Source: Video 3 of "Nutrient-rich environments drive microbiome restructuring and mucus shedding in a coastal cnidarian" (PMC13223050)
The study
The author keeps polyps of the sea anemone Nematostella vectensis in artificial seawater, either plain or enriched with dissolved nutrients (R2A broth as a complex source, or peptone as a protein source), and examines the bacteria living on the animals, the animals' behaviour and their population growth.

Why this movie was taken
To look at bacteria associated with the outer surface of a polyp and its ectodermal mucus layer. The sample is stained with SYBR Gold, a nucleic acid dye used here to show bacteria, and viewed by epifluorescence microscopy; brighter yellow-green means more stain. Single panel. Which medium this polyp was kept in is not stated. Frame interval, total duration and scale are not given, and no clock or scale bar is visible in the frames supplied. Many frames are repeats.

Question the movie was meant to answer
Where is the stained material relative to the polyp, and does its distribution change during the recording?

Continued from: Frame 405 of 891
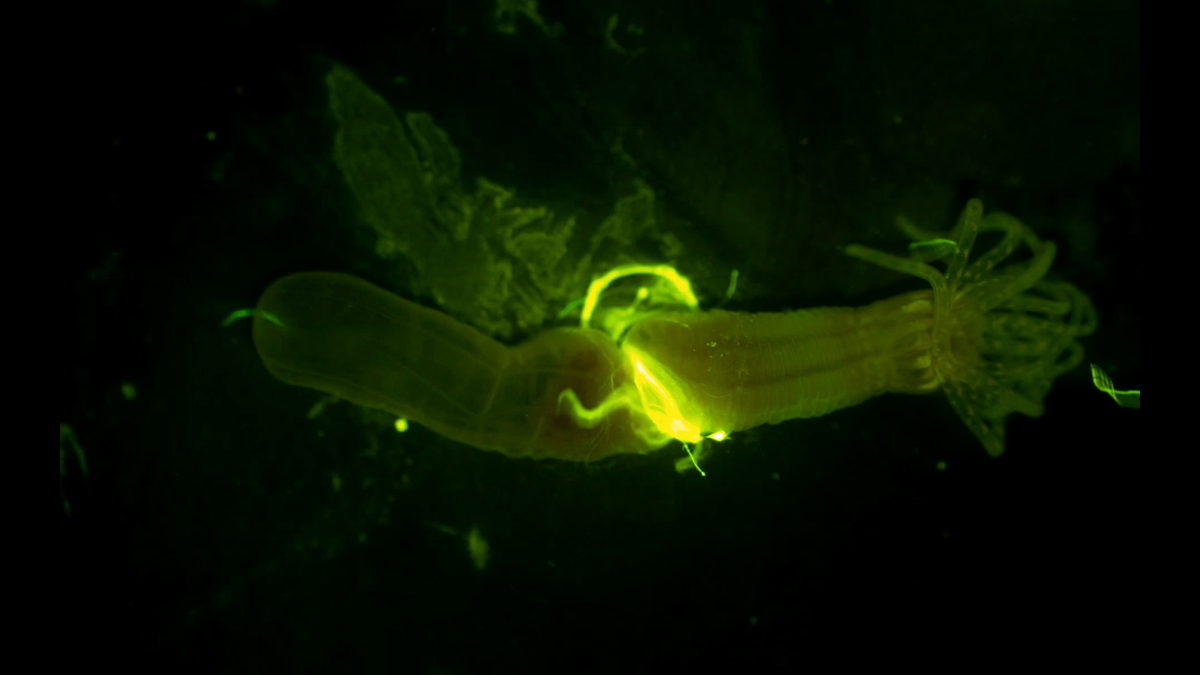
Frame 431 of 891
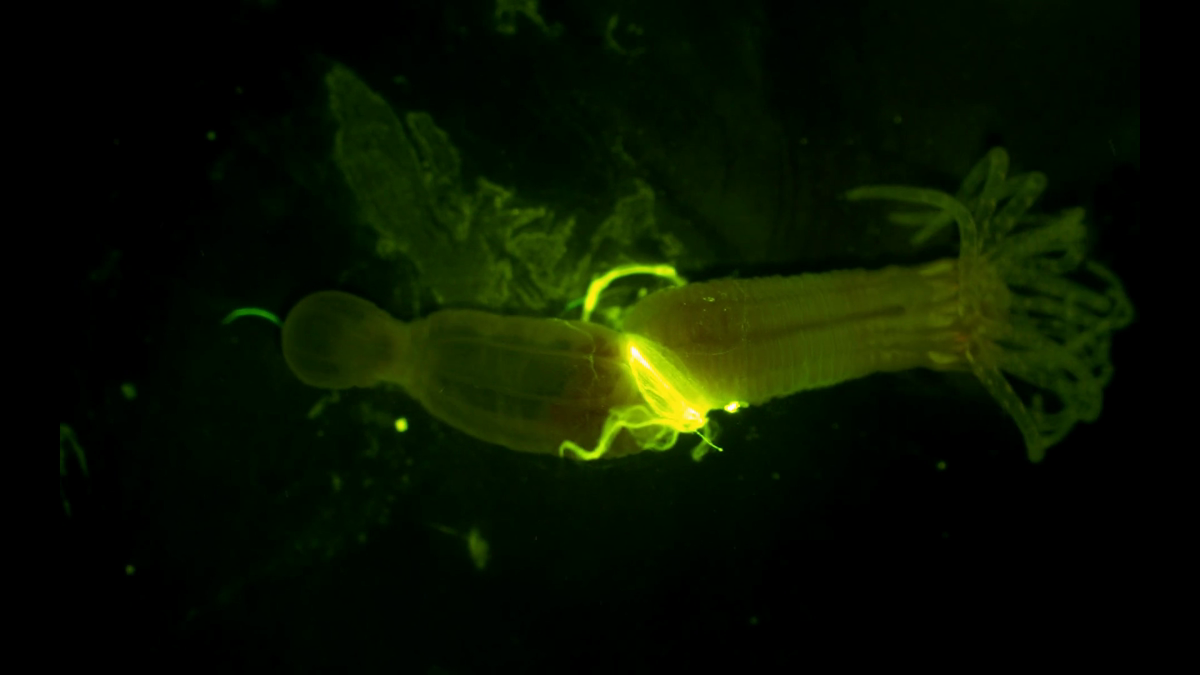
The polyp sends successive waves down its foot, with a second starting before the first is finished. The first pinches off a bulb that shrinks to a tiny terminal knob; meanwhile a new constriction appears near the dark mass, and it then travels tipward to cut off another large bulb. Circular muscle is probably passing gut fluid aborally in pulses, with some leaking back as each bulb empties. The foot ends slightly shorter, while the oral column swings aside, returns partway and extends.

The coat stays at the waist: its belt opens into slightly looser threads and the cord's tail slips back to the outer edge. The arched loop holds its place while the column moves over one end, modestly favouring a tether.

A loose, ribbon-like stained strand drifts in, lies across the tentacle bases, turns and disappears. Its passage suggests weak, temporary contact or water flow; ingestion is not visible. Its origin is unknown, so not every stained strand need be the polyp's mucus.

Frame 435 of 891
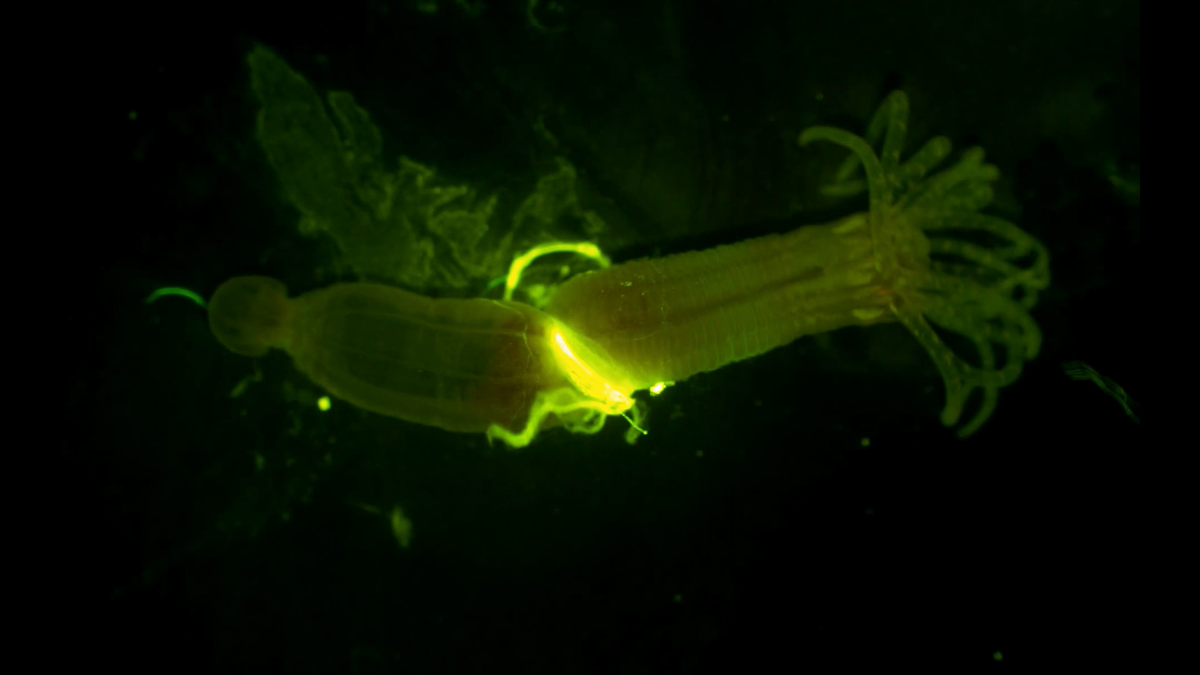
The polyp sends the latest constriction farther toward the foot tip, so the terminal bulb shrinks while the foot behind it fills. Relative to the crumpled sheet and debris, the tip hardly moves, so the wave is probably redistributing gut fluid rather than advancing the animal: circular muscle squeezes fluid past the waist, and some leaks back from the shrinking bulb. The whole view also shifted in the same step, so part of the apparent movement is not the polyp's, and the wave's speed cannot be judged.

The oral column tilts toward the sheet's side, pivoting near the waist, and its tentacles rearrange. Slightly stronger longitudinal contraction on that side could produce the bend. The belt's threads are pressed back into a narrower band as the column tilts, reversing their recent loosening. Loop, cord tail and bright clump keep nearly the same places beside the waist, so the stained coat is refolded locally but neither shed nor spread over the foot.

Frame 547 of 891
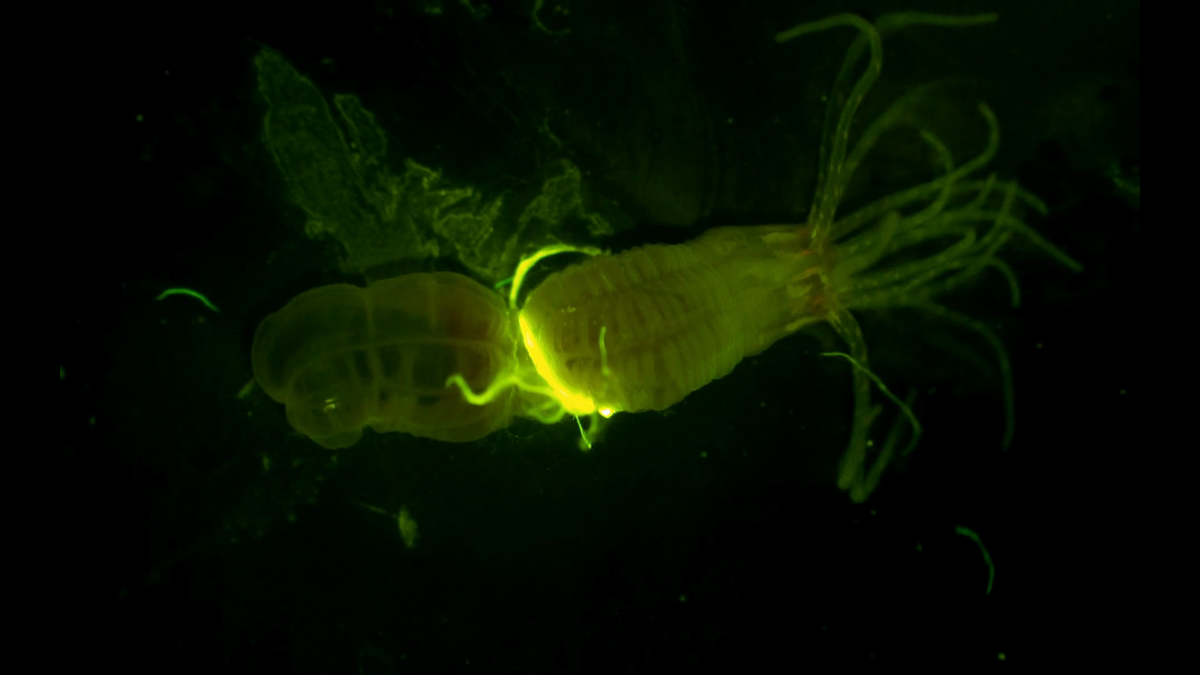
The polyp draws both ends in toward its waist, replacing the long foot with a short, broad one. At first waves still run from the dark mass to the foot tip, shrinking the terminal bulb to a knob, and the foot stays long. Then a deep ring-shaped infolding appears near the tip and the foot pulls in to a lobed sac. It re-extends and shortens again several times, briefly smooth, and each shortened state is creased by several constrictions at once rather than a single travelling waist. Longitudinal muscle probably pulls the foot in, with circular bands dividing it. The oral column bends, returns, and finally shortens into a wrinkled barrel as the tentacles become longer and thinner. The tentacles are hollow and open to the gut, so displaced fluid may help fill them.

As the column shortens, the bright clump rejoins the belt, whose spread threads then close into a dense rim around the swollen column base. A short stained strand now lies on the column, and the cord's tail flips over the foot. The loop hardly moves, but neither does the waist, so the tether remains unproven. The fibre beside the foot tip stays put as the foot withdraws, so it was not attached. No coat is visibly shed.

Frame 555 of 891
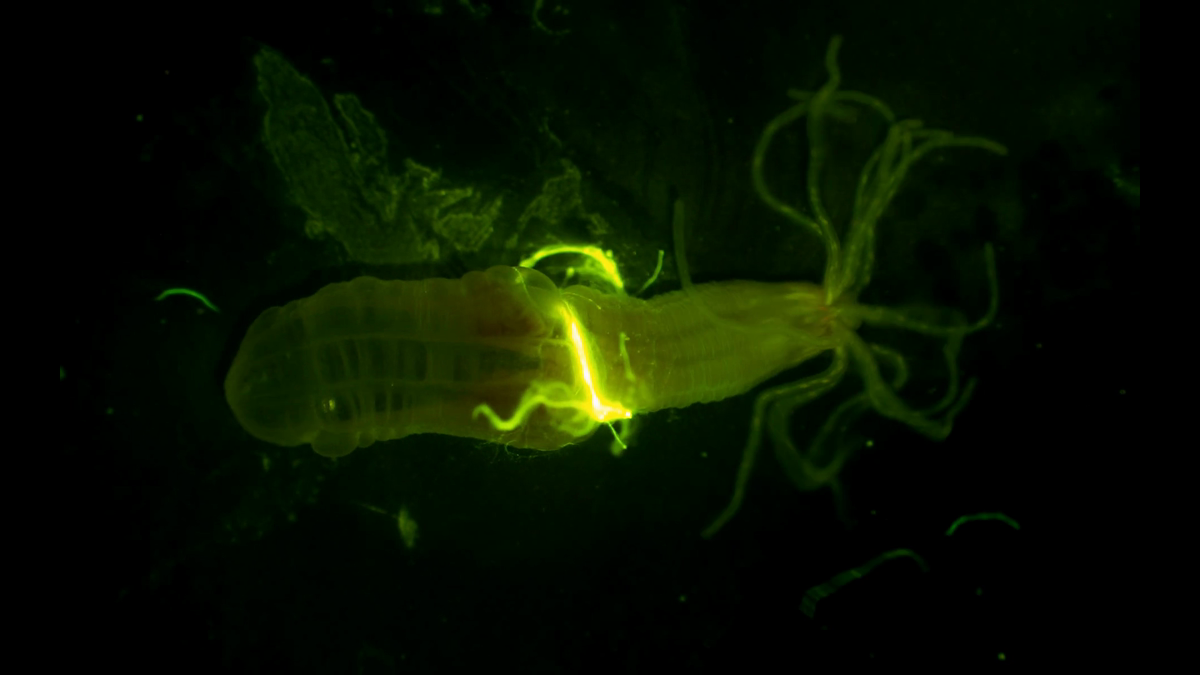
The polyp relaxes the constriction at its waist and squeezes its oral column, so gut fluid probably flows back into the foot. Most of this happens early: the foot's base swells beside the belt, and the dark mass spreads through it. The foot tip then advances modestly as most of its deep creases smooth out, while the swollen oral barrel narrows. Circular muscle is probably contracting there as it relaxes at the waist.

The belt shifts orally and straightens into a tight band. The short strand keeps its place beside the bright clump, so both ride with the column. The loop keeps its position against the crumpled sheet as the belt moves away, which strengthens the case for a tether, and narrowing of the column exposes its other end. Fine threads fringe the foot's base, but the coat does not spread over the foot.

The tentacles fan out and sweep round, one bending back along the column. A free fibre turns nearby and a faint banded ribbon appears, probably stirred by them; its origin is unclear.

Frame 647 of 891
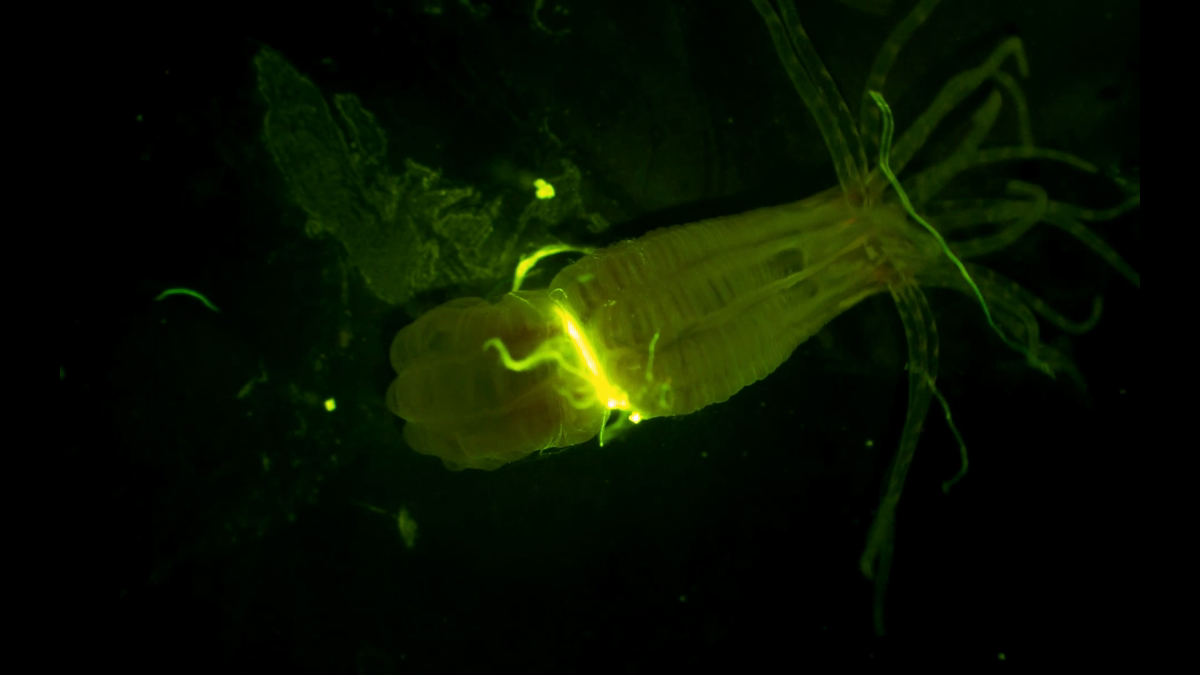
The polyp abruptly withdraws its oral end, then reopens and probably expels a stained pellet. Between one sampled frame and the next the tentacles shrink to a tuft and the column becomes a short, wrinkled barrel, while the foot stays full. Longitudinal muscle of tentacles and column probably does this, as in a protective withdrawal, but no stimulus is visible. Over about 20 frames the column and tentacles extend again. A constriction then rings the mid-foot, and the foot shortens to a lobed stub; it re-inflates a terminal dome several times, so the emptying is pulsed, not steady. The column broadens and the tentacles look fuller, as expected if fluid has gone orally. A bright speck seen through the foot ends up outside it, so it was on the substrate.

During this a stained spot, seen through the wall near the pharynx, creeps toward the mouth. It is briefly obscured, then a bright pellet sits at the oral disc, moves out among the tentacles and shoots across to rest beside the sheet. The nearly continuous track favours egestion; a different fragment drifting in at the same time is separately visible.

The belt hardly moves. The swelling column covers one end of the loop while the sheet-side end stays, favouring a tether. A long fibre ends lying across the tentacles.

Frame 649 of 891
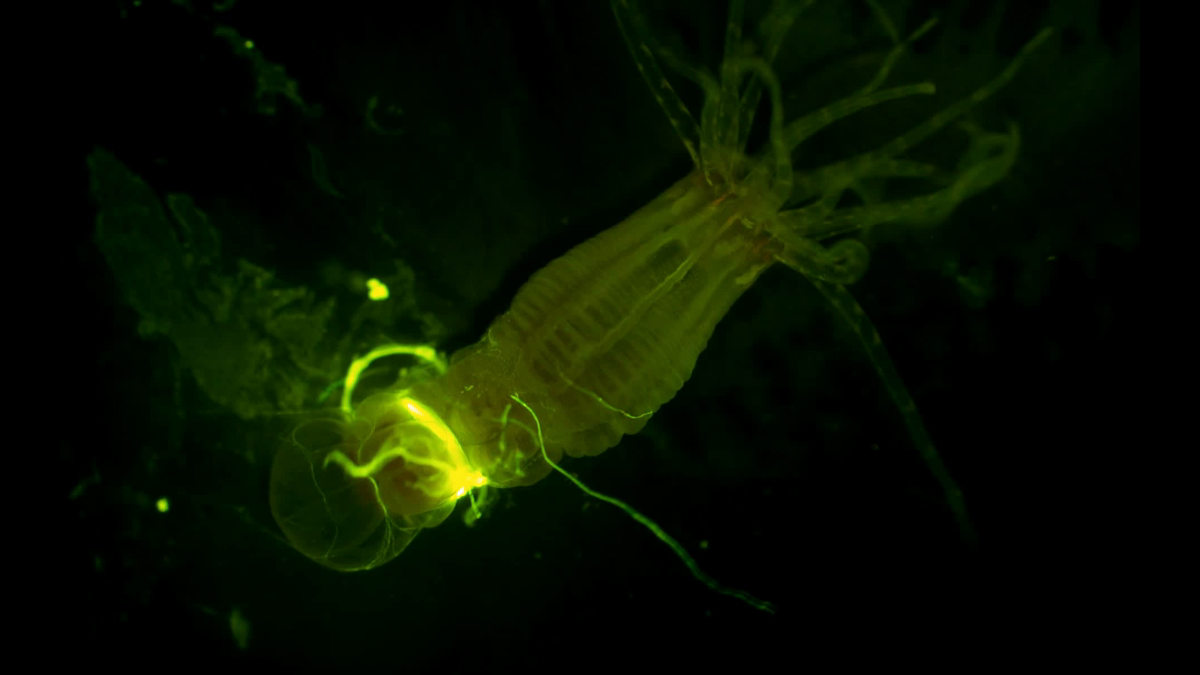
The polyp has inflated its foot again and lengthened its oral column, stretching fine stained threads over the foot. The change comes in one step and the view has shifted, so time was probably skipped. Measured against the substrate debris, the lobed stub has become a smooth, thin-walled balloon turned away from the sheet, while the column tilts toward the sheet's side. The column narrows just oral to the belt, so circular muscle there probably pushes gut fluid aborally, reversing the last transfer. The dark mass sits in the balloon's base.

Some threads branch from the cord, so they are probably surface mucus unfolded by inflation, though others could be mesenteries seen through the wall. The foot is therefore lightly webbed, not bare. The loop barely moves, and a fine line now runs from near its base toward the sheet, favouring a tether.

The long fibre has left the tentacles; a similar one lies across the column, perhaps the same. The clump by the sheet has not moved.

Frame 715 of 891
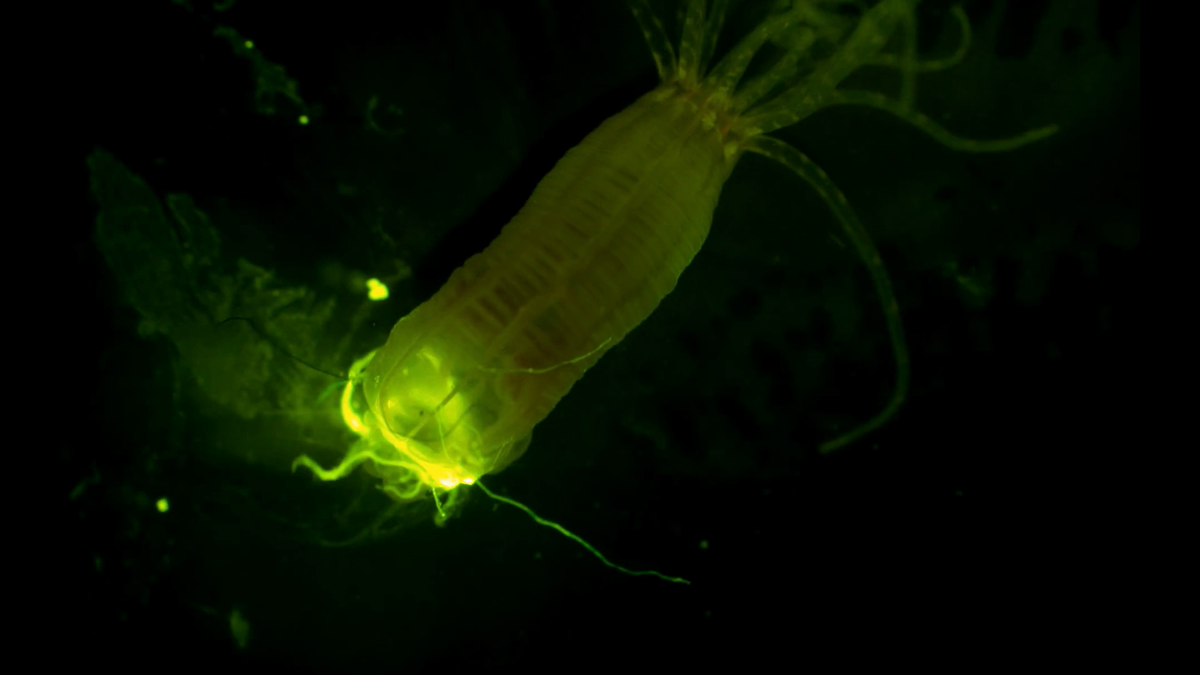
The polyp seems to be pulling its foot orally through the stained sleeve, leaving mucus behind the body. The foot first empties to a lobed stub, reinflates as a smooth balloon, then shrinks again, so fluid is still shuttling. Late on, a translucent bulge swells oral to the belt while the foot beyond it dwindles. By the end no balloon remains; a rounded, thin-walled base crossed by mesentery-like lines sits above the belt, and the oral column has advanced. Longitudinal muscle probably draws the foot up as its fluid passes through the ring. The glow inside the base may be stain seen through or scattered by thin tissue, and an inturned foot is not excluded.

Belt and clump barely move against the debris, while the cord and fine threads now trail beyond the base. A line still runs from loop to sheet, so a tether could hold the sleeve as the animal pulls. The long fibre no longer lies over the column but extends from the belt. This is the strongest sign yet of shedding, though the belt still touches the base.

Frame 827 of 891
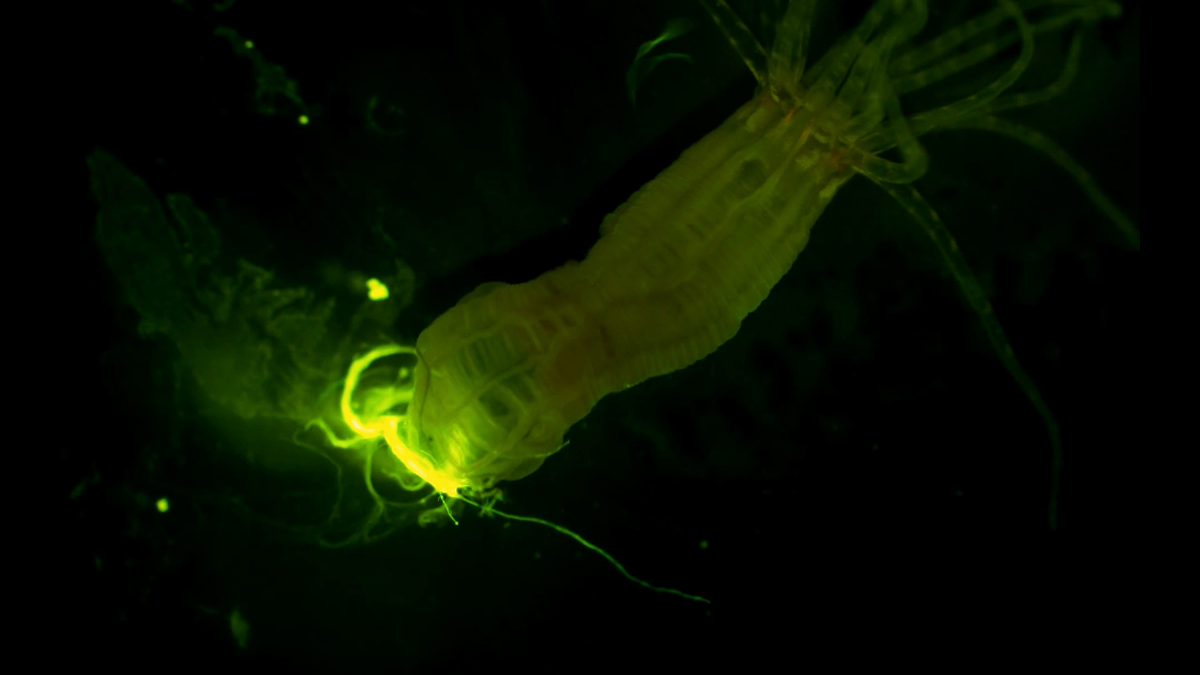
The polyp keeps working its body out of the stained sleeve, and the sleeve collapses where the foot no longer fills it. Gut fluid first re-enters the foot: a bulb swells beyond the belt on the aboral side, then the foot balloons on the oral side below a narrow neck, while the bulb beyond the belt dwindles and disappears. Later refills bulge oral to the belt, so the body wall has largely passed through the ring. Circular muscle probably drives these pulses, with mesentery-like lines showing through the stretched wall. The oral end finishes farther from the fixed debris, though not every pulse gains ground. The reinflation shows that the earlier "base" was the foot itself, temporarily emptied.

Whenever the foot is inflated and clear, a second bright band shows through it, running from the loop to the belt's outer end. It is probably the far side of the ring, making the coat a closed hoop. By the end the foot has withdrawn from the loop, which stays against the sheet and shows its whole arch. The belt has drawn into a thick rope, and the cord and threads trail from it. A fine strand that still crossed the column last time ends beside the foot, as expected if the body slides through its mucus. The loop is probably anchored to the sheet, so pulling strips the coat aborally. Shedding is well advanced but incomplete, because the rope still touches the foot's edge.

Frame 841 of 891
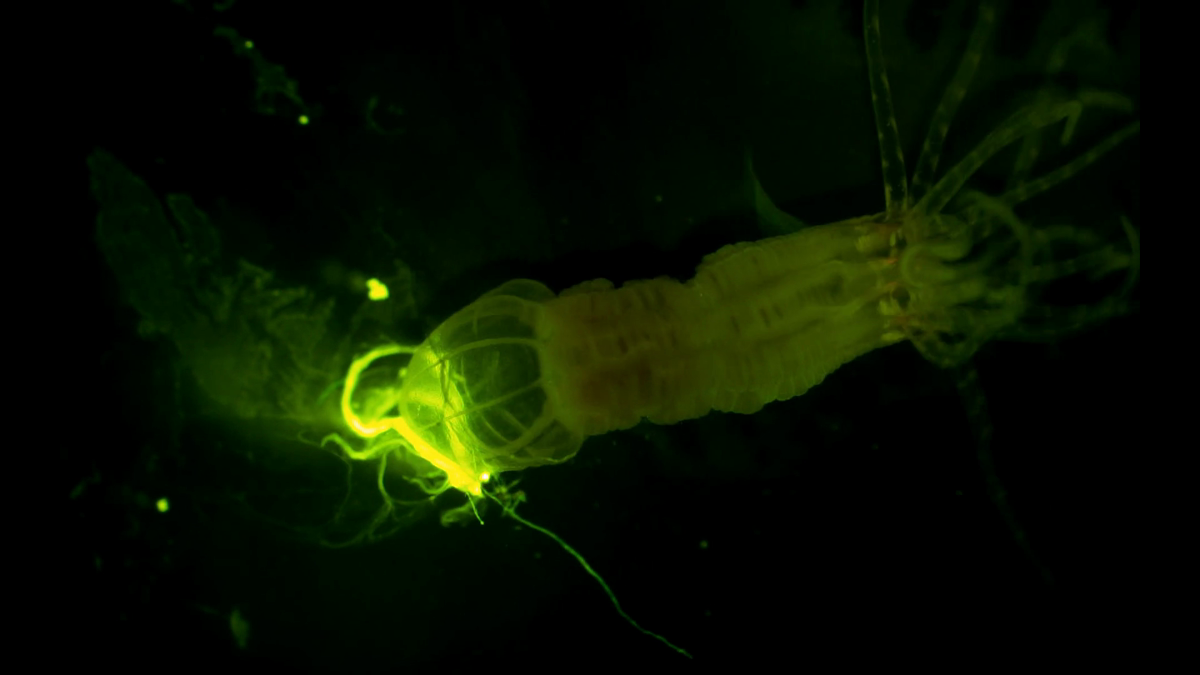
The polyp refills its foot from a shortening column, so the body's aboral end presses back toward the stained sleeve rather than pulling farther out. A small translucent dome first bulges beyond the wrinkled column, then grows into a thin-walled balloon with lengthwise mesentery lines, while the opaque column draws back orally and becomes more closely wrinkled. Longitudinal muscle probably shortens the column, displacing gut fluid into a foot that resists less. The column also swings sideways, pivoting near the sleeve, and the tentacles curl and rearrange.

The loop and rope scarcely move against the debris, though the rope's far end shifts slightly and its long fibre swings. Foot and rope remain in contact. The hoop's far side again shows as a bright band across the inflated foot, in the same place as before, so it is probably the sleeve seen around or behind a translucent wall; some fine strands may still be mucus draped on it. The oral end gains little distance from the rope, so this pulse does not advance shedding, and the coat is not yet free.

